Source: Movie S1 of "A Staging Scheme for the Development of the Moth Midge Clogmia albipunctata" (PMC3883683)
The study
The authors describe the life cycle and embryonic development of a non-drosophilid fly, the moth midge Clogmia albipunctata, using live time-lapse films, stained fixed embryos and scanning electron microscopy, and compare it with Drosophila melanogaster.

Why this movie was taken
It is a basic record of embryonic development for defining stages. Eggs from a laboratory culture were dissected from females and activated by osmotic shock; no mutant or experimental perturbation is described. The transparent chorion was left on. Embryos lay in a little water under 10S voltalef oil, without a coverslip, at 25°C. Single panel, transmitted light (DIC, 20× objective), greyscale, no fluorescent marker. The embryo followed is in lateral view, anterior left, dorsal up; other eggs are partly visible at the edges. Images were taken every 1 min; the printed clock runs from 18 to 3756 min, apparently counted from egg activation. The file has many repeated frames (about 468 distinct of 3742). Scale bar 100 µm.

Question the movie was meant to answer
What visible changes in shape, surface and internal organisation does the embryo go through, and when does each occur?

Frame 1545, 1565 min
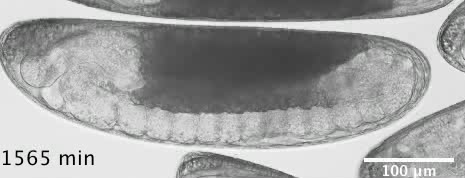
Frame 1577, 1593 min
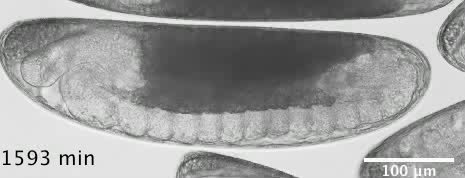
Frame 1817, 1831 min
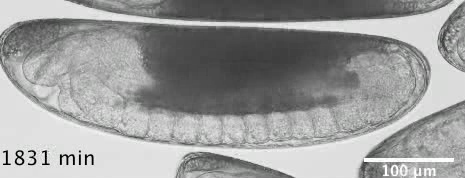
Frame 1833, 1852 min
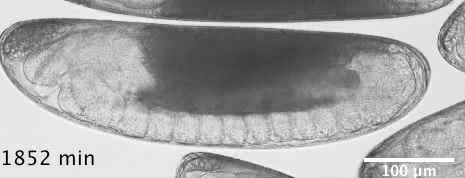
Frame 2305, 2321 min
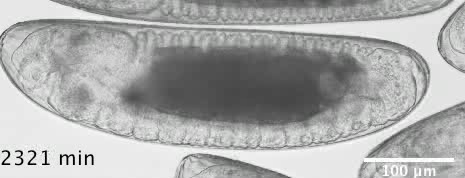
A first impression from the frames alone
Yolk-bearing outer covering balls up, crosses the head in about 14 min and sinks just before the back closes. Seen: a granular dark wedge sits over the head for hundreds of minutes, rounds up at 1971-1978 min, moves back about 100 µm in about 14 min, becomes a ball 40-50 µm long and disappears into yolk by about 2034 min. Pale dorsal tissue then covers the yolk from head to tail. At 2048 min the neighbouring egg shows a similar dark ball separated from its main yolk. Known: in Tribolium the serosa ruptures, contracts and compacts into a dorsal organ. Inference: Clogmia may do the same, with the contracting membrane also returning yolk stranded over the head and perhaps pulling on the flanks. Drosophila, with a single amnioserosa, lacks this form of the event.

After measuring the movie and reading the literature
Egg covers pull back, carrying a yolk lobe
When a moth-midge embryo's outer membranes tear and shrink, a lobe of yolk lying over the head moves back about 90 µm in 14 minutes and sinks in behind the head as a ball; the paper already shows the membrane retraction, and the same yolk-lobe movement has been described in another fly.

Cause cannot be tested here: the film has no label and no cut membrane. What can be checked is movement, timing and repetition.

Midge embryos, unlike Drosophila, are wrapped in two complete membranes that must be removed before the back closes. The first reader saw a dark covering over the head round up, run backwards and sink, and suggested a shrinking serosa.

The movement is real. In the main egg the wedge sits still for over 500 min, then its rear edge moves 88 µm between 1978 and 1992 min, slows to about 1.5 µm/min, and is gone by 2034 min. Drift is below 1 px. A travelling ball is seen in 2 of 2 eggs whose back is in view, and the anterior pole clears abruptly, at different times, in 4 of 4 eggs whose tip is in view. Only eggs in this one film were counted; Movie S2 ends too early.

The identity needs correction. The head cuts the wedge off from the front of the yolk as it rises, so the body is yolk, with membrane around it at most. The shrinking is centred elsewhere: a mid-back mound shortens from 257 to 72 µm between 1992 and 2020 min, and also shortens in the neighbour. In Figure 9 the coloured extraembryonic tissue lies over and then behind the dark body, which is left uncoloured.

Some measurements go against a stronger reading. I had inferred that the ball is dropped while the serosa runs on. The gap between ball and mound does open in both eggs, but it stays wide only in the main one; in the neighbour it goes from 10 to 28 and back to 15 µm, and the ball creeps on in both. I have lowered that reading accordingly.

The main event is in the source paper: rupture, retraction with the anterior pole first, reabsorption and closure, drawn in Figure 9 and timed in Figure 3, with the ball unmarked in Figure 2. The yolk lobe is not described in the parts read. Its retraction with the contracting serosa is stated for Megaselia in PMC9574642. What is left as new is the Clogmia case, its speed and shape.

Verdict: observation confirmed, identity partly right, an ordinary case of known membrane withdrawal. Labelled amnion and serosa, filmed dorsally at intervals of seconds, would show what covers the ball and whether it is pulled.

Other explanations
1. The ball is the compacted serosa itself (dorsal organ): about 10%. For: it appears at retraction and sinks. Against: yolk texture and continuity with the wedge; the mid-back mound is what shrinks (2 of 2 eggs); Fig. 9H-J leaves the dark body uncoloured, with the yellow tissue over and then behind it. No marker.
2. The ball is a yolk pouch covered by amnion that the serosa leaves behind, a refinement of the best explanation: about 20%. For: gap stays wide in the main egg. Against: it narrows again in the neighbour, and the ball keeps moving in both. Not excluded.
3. Yolk pushed back by head growth alone: about 4%. Wedge stationary for over 500 min, then gone from the pole in one or two 7-min steps.
4. Drift, focus or splice: under 1%.

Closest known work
Nearest: PMC9574642 (opened in part). Megaselia: an anterior portion of the yolk sac extends between the brain anlagen until the serosa ruptures, and retracts with the contracting serosa. Same event; differs in species and in being shown in stained embryos. Left as new: the same movement in Clogmia, its speed and the ball shape.
PMC3883683, source (opened): same species, same retraction, lobe not described in the parts read.
PMC5851697 (opened in part), Megaselia: serosa ruptures, contracts and is internalised; no anterior lobe in the passages read.
PMC4786423 and PMC3828757, Tribolium (opened in part): dorsal organ, and an amniotic dorsal organ that moves to behind the head; similar place, but tissue rather than yolk.
PMC3883658 (opened in part), Megaselia stages: serosa breaks at stage 15.

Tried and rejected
Drift, brightness step and splice: none explains it. My earlier claim that the ball almost stops and is left behind was re-tested at 4 depths and 3 thresholds in the main egg and in the neighbour: weakened, because the ball keeps creeping and the neighbour's gap narrows. Right-edge egg, first left uncounted: granules persist to frame 2171 and are gone by 2185. Ball volume and full detachment are not claimed, since the mask joins the main yolk. Searches for mosquitoes, sciarids and other lower flies gave no specific report.

